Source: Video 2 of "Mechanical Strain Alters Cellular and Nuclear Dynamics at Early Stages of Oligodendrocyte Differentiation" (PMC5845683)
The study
The authors culture oligodendrocyte progenitor cells (OPCs) isolated from neonatal rat brain cortex on fibronectin-coated elastic silicone (PDMS) plates. They switch them to differentiation medium, with or without a constant 10% tensile stretch of the plate, and examine nuclei, cell movement and cytoskeleton over the first 48 h.

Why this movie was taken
It is an example of the low-magnification recordings used to trace the paths of individual cells. Left panel, labelled "No Strain": OPCs on an unstretched plate. Right panel, labelled "10% Strain": OPCs on a plate held at 10% static strain. Both are in differentiation medium, filmed from about 1 h after induction and the start of strain. Bright field, 20x objective, with no fluorescent marker; cells are seen by their outlines. 100 frames, 36 s apart; the printed clock runs from 0.0 to 59.4 min and counts from the start of filming. Scale bar 50 µm.

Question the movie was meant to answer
How do OPCs move over one hour early after induction, and does their movement differ between unstrained and strained plates?

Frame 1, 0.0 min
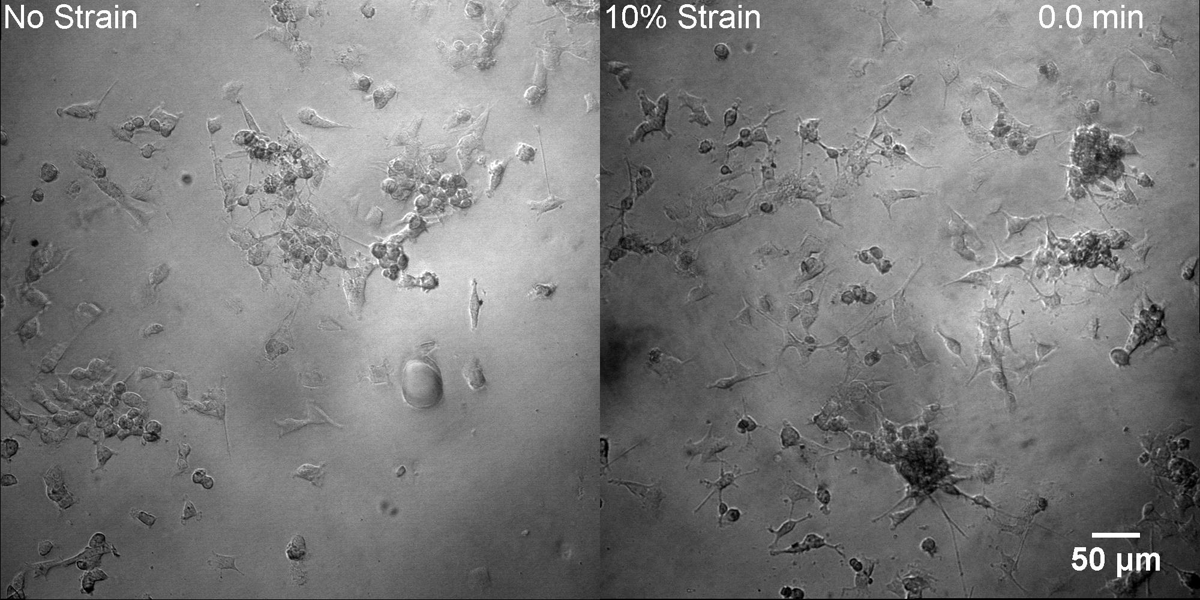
Oligodendrocyte progenitors are the migratory precursors of myelinating glia. In other work, they move by extending actin-driven processes, gripping fibronectin through integrins, and using myosin to pull the cell body forward; as they differentiate, they generally lose motility and grow branched arbors. The same adhesions link the substrate to the cytoskeleton and, through it, to the nucleus, so a held stretch could change traction, adhesion turnover or process growth. This experiment asks whether 10% static strain alters movement during the first hours after induction.

About an hour in, the cells on both plates are attached but still look like early progenitors. Many are single and compact, spindle-shaped or tapered with one or a few thin processes, a polarity suited to crawling, and none shows a mature, sheet-like arbor. Others sit in clumps of rounded cells, partly over flatter, well-spread cells, and fine processes bridge neighbours; cells held in clumps will probably travel less than isolated ones. Some flat cells may be other glia, which bright field cannot exclude.

The strained field has denser clumps, with long straight processes radiating from one, and more multipolar single cells. These are different fields with different local density, so strain need not be the cause. Movement cannot yet be judged from a single frame.

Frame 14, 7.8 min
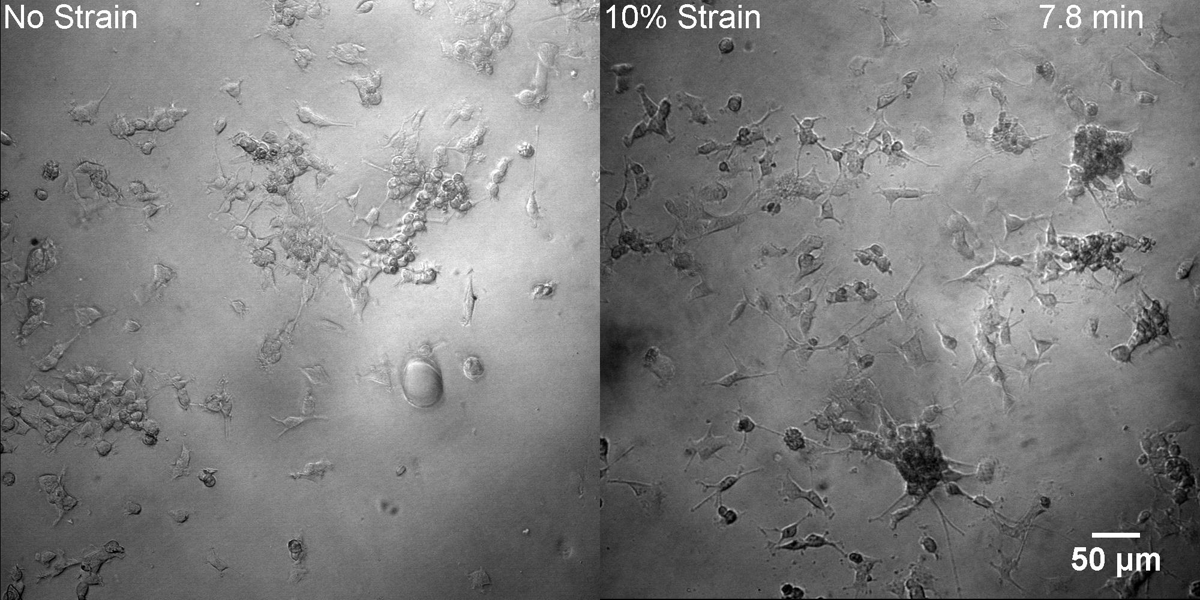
Over these first eight minutes the progenitors mainly remodel their shape and grip, with little net travel. On the unstrained plate, the flat, elongated cells beside the lower clump draw in and become more compact, and a tapered single cell keeps its outline for most of the interval, then rounds up within about the last minute. Such abrupt rounding probably reflects actomyosin contraction outpacing adhesion; early mitosis or detachment could look alike. Rounded cells linking the two upper clumps also rearrange into a more strung-out chain.

On the strained plate, small clusters shift their members and one spread cell narrows into a spindle. A triangular cell beside the large clump goes further: it rounds at about 5.4 min and is covered in blebs by 7.2 min, probably because cortical contraction is tearing membrane from cortex, as in stress or early death. Most other bodies keep their places, and the long processes radiating from the large clump and the bridges between neighbours persist, suggesting stable anchorage.

The unstrained cells may be changing shape more, but different crowding and a short interval leave any strain effect undecided.

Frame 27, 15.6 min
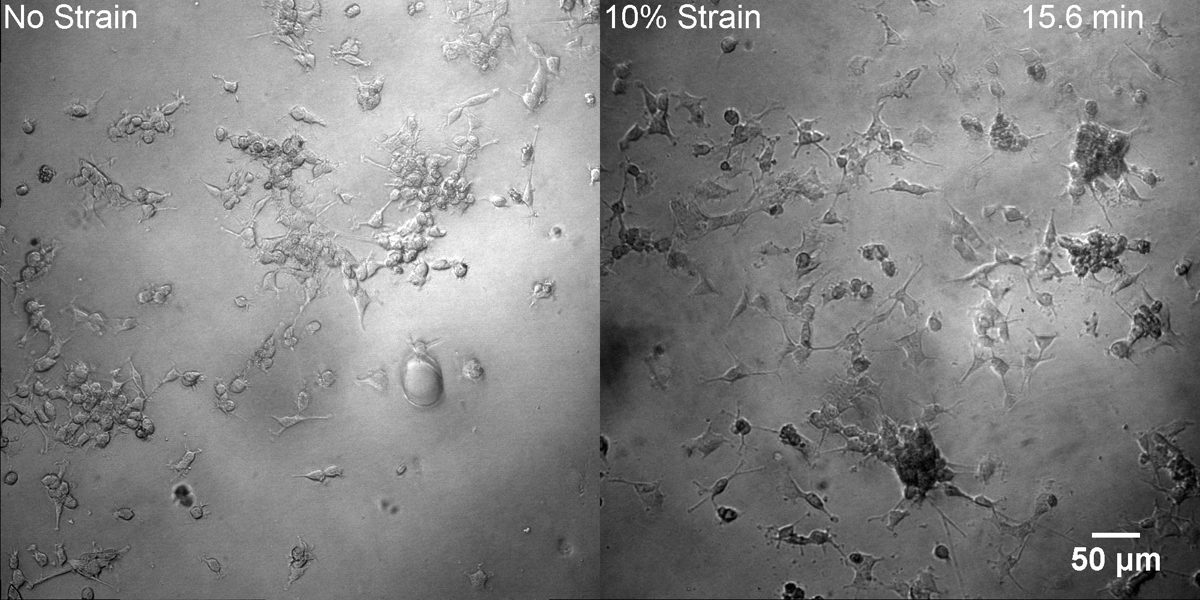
The unstrained progenitors now show a repeated sequence in which one end releases, the body contracts and the cell is re-placed. The lone spindle beside the upper clumps holds its length until 11.4 min, is short one frame (36 s) later and round by about 13 min. Its body jumps roughly 20 µm, ending near its former clump-facing tip, so its far end let go while the near one held, probably through myosin pulling against uneven adhesion. By 15.6 min it reaches cells extending from the clump. Nearby, flattened groups resolve into strings of rounded cells, and a small spindle shortens into an oval. Rounding in several cells makes mitosis an unlikely shared cause; weakening adhesion or handling stress remains possible. One pair abruptly becomes dark and blurred as it shifts, probably by lifting off rather than crawling.

The strained cells also respond: a teardrop-shaped cell rounds by about 9 min and ends roughly 24 µm along the line of its longer process, and a small group opens into a row. The blebbed cell does not re-spread, which makes injury likelier than a passing contraction. Still, most bodies and the large clump's processes persist, so the difference so far is one of degree, confounded by crowding.

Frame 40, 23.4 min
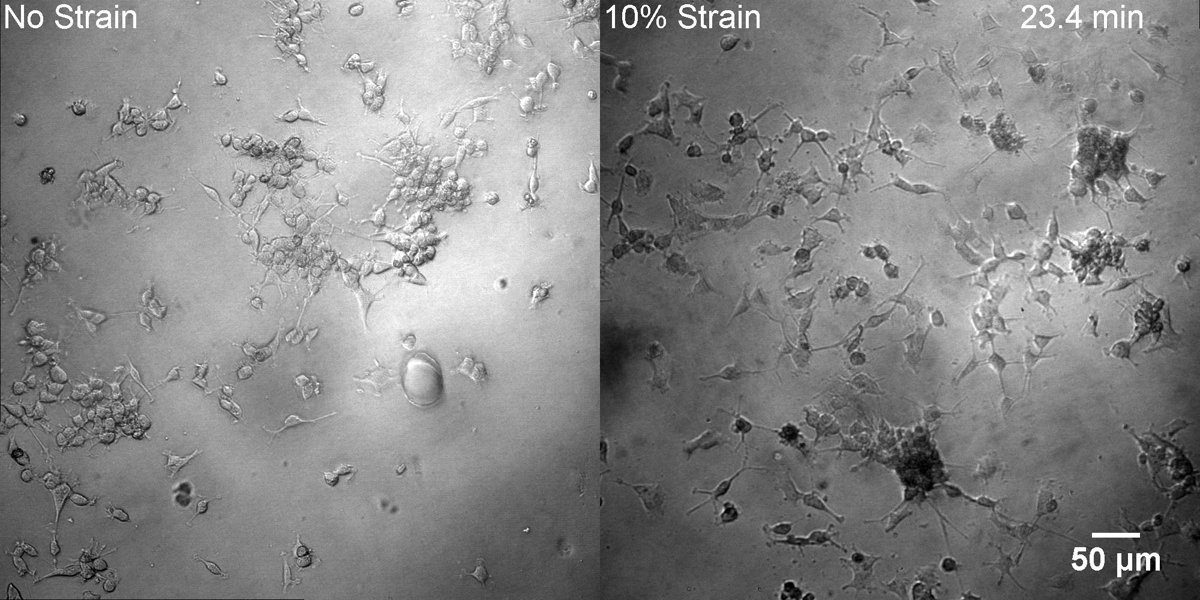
The unstrained progenitors are pulling in cell contacts while neighbours re-extend, so the rounding seen earlier looks like part of a reversible cycle rather than only failing adhesion. At the lower edge of the larger central clump, a short chain holds its reach until about 18 min, then folds into the clump by 21 min. Its outer member is the former lone spindle, now carried about 60 µm in the ten minutes since it snapped; actomyosin tension through cell-cell contacts probably reeled it in. A spindle above the clumps resolves into two bodies side by side, one raising a new process, and two small cells come together and flatten. A spiky cell on the edge of the large round inclusion rounds up and moves off it. Beside the inclusion, the earlier rounded cell re-spreads as two distinguishable bodies; overlapping cells parting would explain this, and so would a division, but no furrow is resolved.

The strained progenitors rearrange more locally: a row of rounded cells tightens and one flatter cell narrows. Travel occurs, however: a small cell near the large clump, tapered earlier, rounds and lies against one of its long processes, about 30 µm from its start. The main process and many bridges persist; anchorage or crowding could limit the rest.

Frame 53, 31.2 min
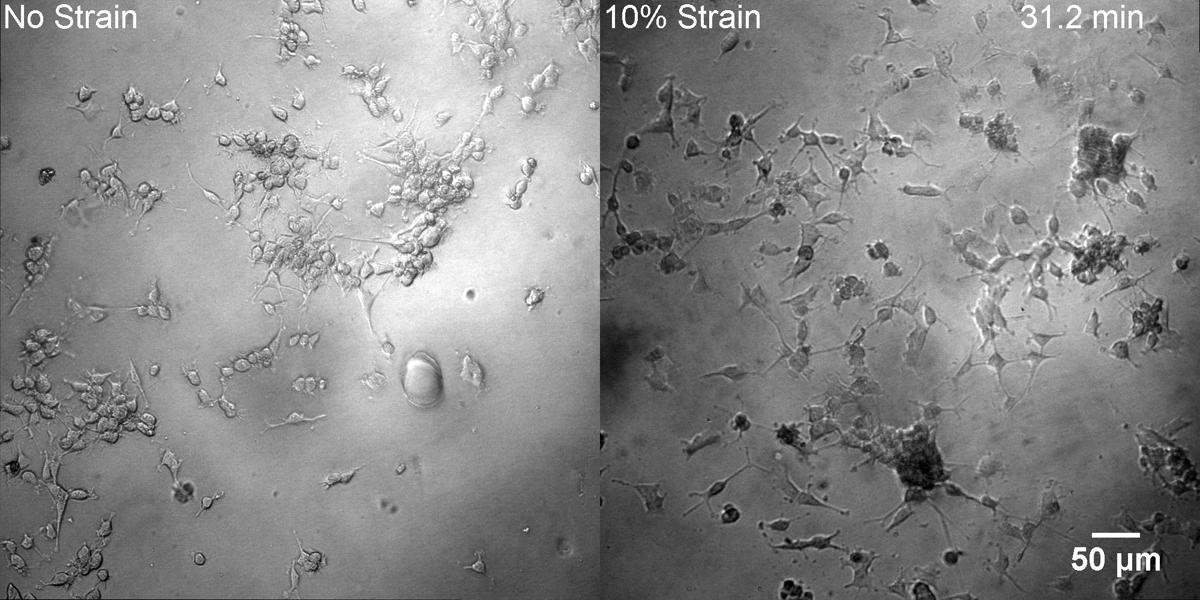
The unstrained progenitors keep cycling between spreading and contraction. Near the edge of the field opposite the lower clump, rounded cells joined through a stretched spindle hold apart until 28.8 min, then close from about 60 to 40 µm by 31.2 min; a hold followed by rapid closure suggests that a grip failed and stored actomyosin tension shortened the link. The two bodies above the clumps separate into compact ovals. One draws back while the forked foot of its process stays put and the shaft thins to a thread, so retraction does not always need the distal grip to fail. Extension continues too: a cell below the lower clump has a process about 60 µm long, and a tapered cell below the central clump lengthens toward the separate small round cell that left the inclusion, nearly meeting it.

The strained progenitors can release as well. An isolated spindle straightens and keeps both tips until 30.6 min, then loses one tail within a frame, while its forked other end stays anchored and its body barely moves. This weakens the idea that strain simply locks adhesions. Nearby multipolar cells keep their bridges and places, so strained cells still appear less mobile overall, with crowding unresolved as a cause.

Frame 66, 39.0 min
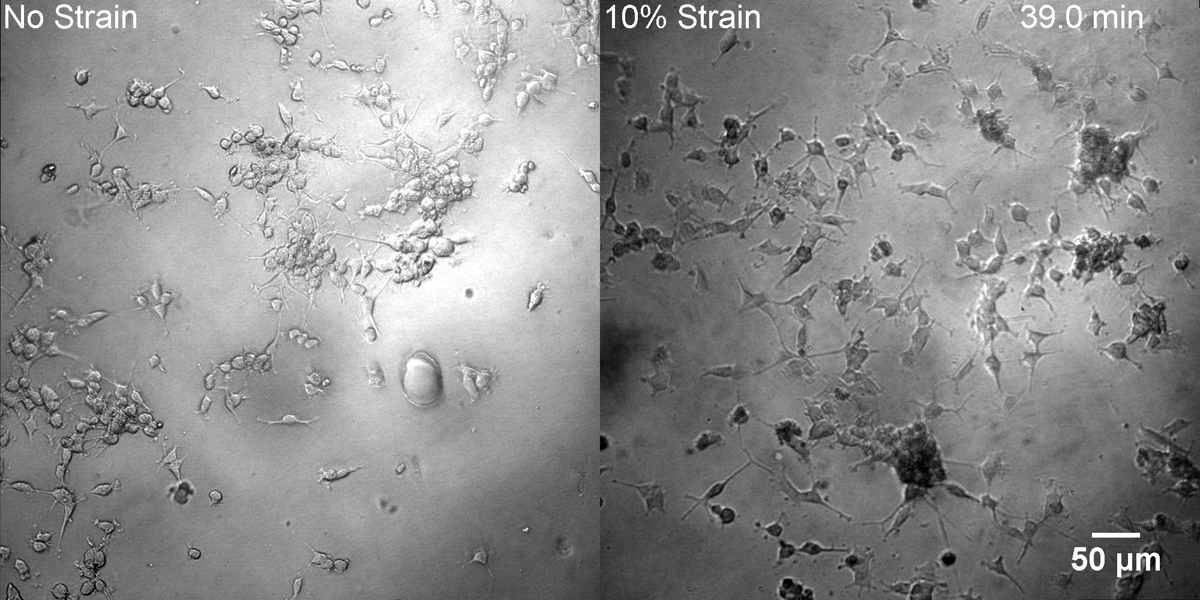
The unstrained progenitors keep releasing and re-making contacts, and not always abruptly. The tapered cell below the central clump meets the small round cell with fine filaments, and that cell then moves steadily about 24 µm toward the clump by 39.0 min. A gradual approach fits traction through the new contact, or the round cell's own crawling, rather than a sudden snap. By contrast, two cells bridging the larger central clump and the group above it stay joined until 34.2 min and are apart at 34.8 min, each then drawing back toward its own group; here the junction between cells, not the grip on fibronectin, is where the tension broke through. Beside the inclusion, the re-spread group sharpens into two cells with pointed corners, supporting reversible contraction rather than cell death.

On the strained plate, the spindle that lost its tail keeps its forked end anchored, and the blunt end ruffles and begins to flatten by 37–39 min, almost in place; the lost tail has not yet regrown. A small clump narrows, while the large clump's main process and neighbouring multipolar cells persist. Strained cells can therefore contract and begin to re-spread with little obvious travel; crowding still confounds the comparison.

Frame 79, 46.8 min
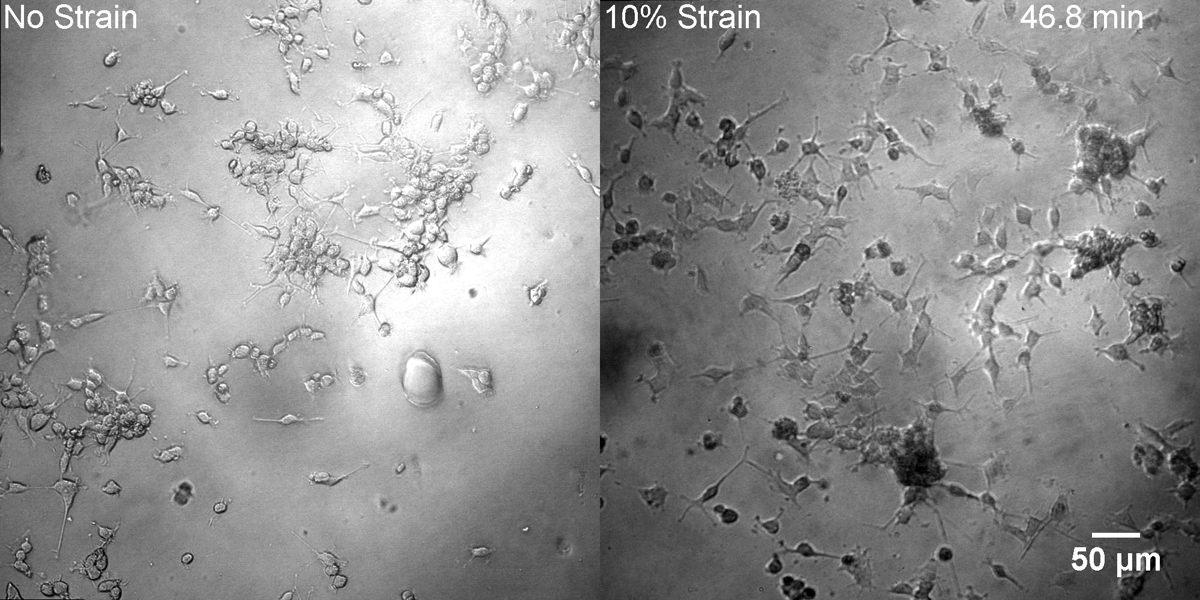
The strained progenitors now show that contacts in a cell group can give way under static stretch, not only those of a lone spindle. The ring of cells beside one dense clump stays closed until about 43 min; one junction then thins over roughly two minutes and has opened by 46.8 min, leaving the lower members in a row toward the clump and the upper ones apart as teardrops. Slow thinning suggests that one contact weakened under tension rather than snapping. The spindle that lost its tail grows a pointed one again and spreads, so it has now recovered almost in place. Two nearby triangular cells narrow gradually, and a small cell rounds up. The large clump's main process persists, so release remains local.

The unstrained progenitors hold or extend contacts. The cell below the lower clump keeps its process at about 60 µm, anchored at the same foot, an oval cell becomes a spindle, and two strings of rounded cells join into an arc. The small round cell below the central clump stops approaching; it drifts sideways about 15 µm as its link thins to a thread.

Both plates thus remodel contacts; strain does not abolish this, and comparing net travel still needs tracks.

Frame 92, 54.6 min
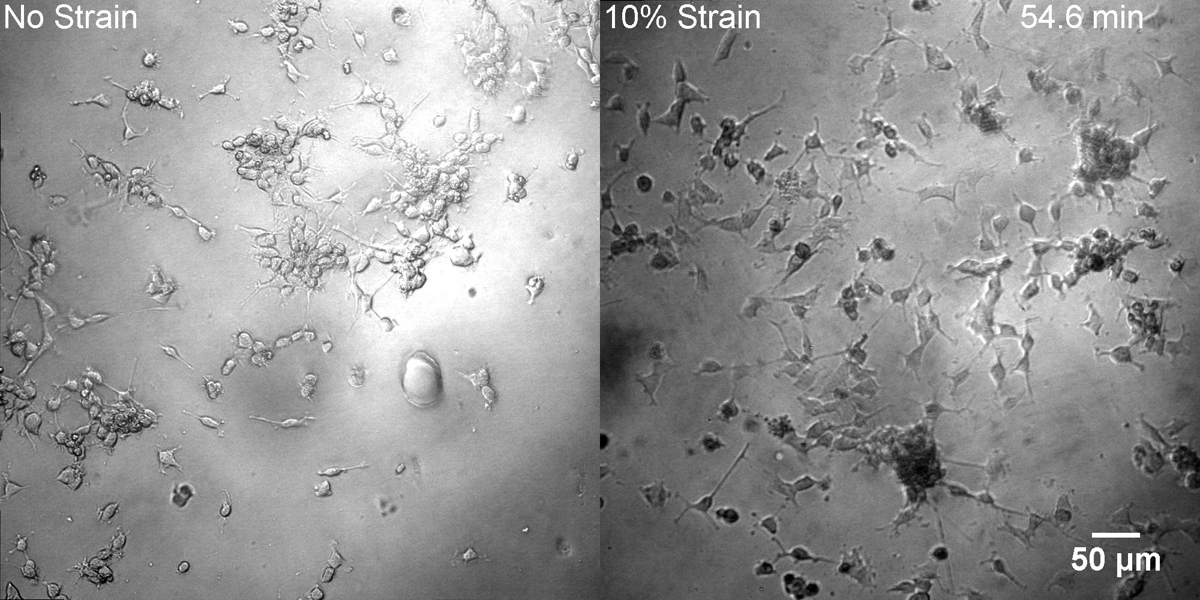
The unstrained progenitors end one long hold and redistribute contacts, so the earlier growth was not stable outgrowth. The cell below the lower clump keeps its 60 µm process until 49.8 min; its foot is loose by 50.4 min, and the process shortens to under 30 µm by 52.2 min and is almost gone by 54.6 min. Sudden release followed by minutes of withdrawal suggests that the distal grip failed and actomyosin then took the process in. By contrast, a cell bridging the upper-left group and the central clump loses its thin link to the clump by about 53 min and shifts roughly 20 µm over the interval, a slower displacement more like traction-driven movement. The arc loosens at both ends, leaving separate rounded cells, while the isolated spindle below it keeps both processes, so release remains cell-specific.

The strained progenitors also lose contacts: a branched process joining two cells is reduced to one straight arm, and a pair becomes a compact group of rounded cells. The cell that blebbed early breaks into a scatter of dark beads, most likely apoptosis. Yet most surrounding bodies and the large clump's main process persist. Travel still looks smaller there, but crowding could explain it.

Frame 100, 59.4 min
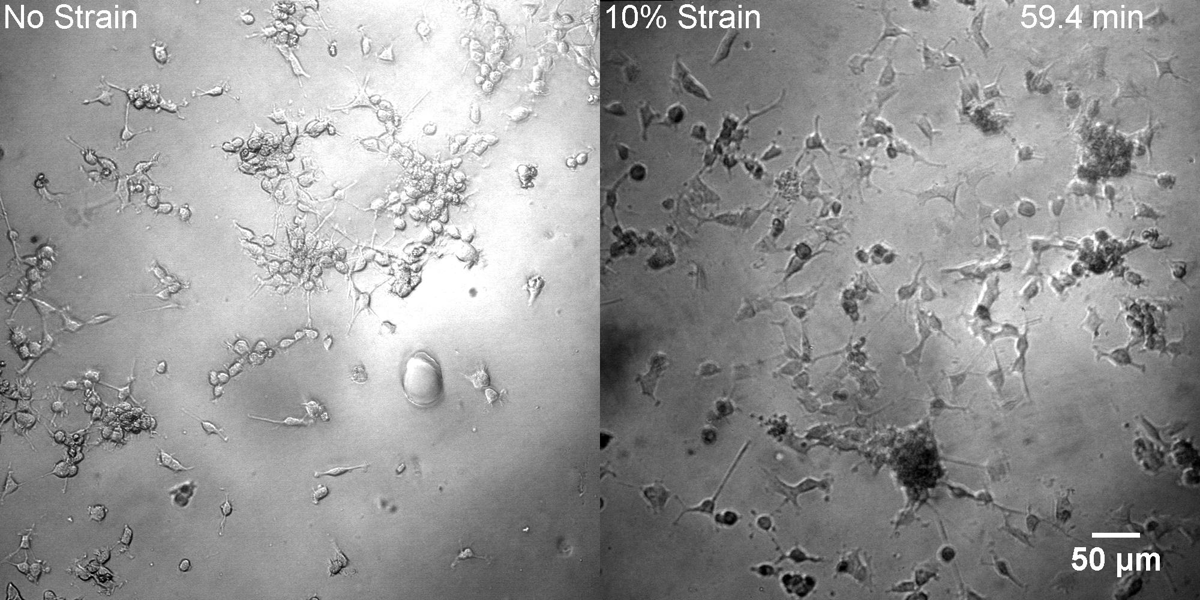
The unstrained progenitors finish the hour still making and breaking contacts. The end cell of the chain trailing from the upper-left group is rounding by about 56.4 min, stays out until 57.6 min, then moves roughly 20 µm closer to the group by 58.8 min, in steps that shrink from frame to frame, as expected if its distal grip failed and tension in a link too fine to see reeled it in. A two-cell cluster shifts more gradually to meet the spindle below the arc, and the arc lengthens again. Below the central clump, the thread to the small round cell is lost by about 58 min while that cell stays put, so the link was no longer what held it in place.

The strained progenitors also contract: a branched, joined pair separates into a tapered and a round cell, and some teardrops round up nearly in place, while the large clump keeps its main process.

Overall, both plates show contraction and remodelling. Cell outlines change less under strain, including outside the large clumps, but single fields with different numbers of bridges prevent assigning that to stretch without cell tracks and replicates.

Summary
Oligodendrocyte progenitors move by extending processes, gripping fibronectin and contracting with actomyosin (machinery known from other work, not labelled here). Over this hour both plates showed cycles of spreading, release, contraction and regrowth, and no cell formed a mature arbor.

Unstrained cells drew in from flat to compact shapes by 15.6 min, then both extended and retracted. A lone spindle collapsed within one frame at 11.4–12.0 min, joined a chain and was folded into its clump by 21 min, about 60 µm away in all. A process held at about 60 µm from 31 min let go at 49.8–50.4 min and was almost gone by 54.6 min. Many retractions followed a long hold, suggesting sudden loss of grip under tension, while others were gradual.

Strained cells cycled too: an isolated spindle lost one tail at 30.6–31.2 min, kept its other end anchored and regrew the tail by about 47 min almost in place, and a ring of cells opened between about 43 and 46.8 min. One cell rounded and blebbed by 7.2 min, never re-spread and fragmented after about 47 min, most likely dying. The large clump and its main process kept their place throughout.

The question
The movie answers this partly. In both conditions most cells move by irregular local steps, with shape change, contact remodelling and shifts of about 20–30 µm, rather than by sustained directed crawling; a few unstrained cells go 45–60 µm. Unstrained cells rearrange more. Over steps of 7.8 min, the median similarity of cell-bearing patches to themselves is 0.50 on the unstrained plate and 0.75 on the strained one, and 0.74 when the strained plate's large clumps are left out. This suggests less movement under strain, without loss of activity, and the clumps alone do not explain it. The companion close-up movie points the same way with one cell each: the unstrained nucleus travels about 45 µm in 30 min almost straight, the strained one about 23 µm by a bent path. The movie cannot establish that stretch is the cause: it shows one field per condition, the strained field has more bridges, and no tracks or replicates are shown. Earlier work on strained OPCs found cell bodies stable for about 20 min after stretch, with shape change and motility afterwards (PMC5397481), so filming from 1 h may start after some cells have already relaxed the imposed strain.

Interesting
First, unstrained cells lose much of their flat spreading within 15.6 min. Early differentiation could shift the balance from adhesion to contraction, but cooling or medium change is equally plausible. I am confident of the shape change, not its cause. Filming before induction, with a mock medium change and temperature control, would test it.

Second, tension seems to be released at different weak points. Processes often hold for minutes, then let go at the foot; two unstrained cells instead parted at their junction at 34.2–34.8 min, and another drew back leaving its foot behind at 31 min. I am fairly confident of the timing and less so of the mechanism. Labelled paxillin and cadherin, traction microscopy, and blebbistatin or laser cutting of processes would test it.

Third, scattered unstrained cells below the central clump appear as short strings by 31.2 min, an arc at 46.8 min and a chain at 59.4 min. Adhesion between cells may organise their movement, though crowding or chance could produce this. My confidence is moderate to low. Tracking labelled nuclei at several densities, with cadherin blocked, would test it.

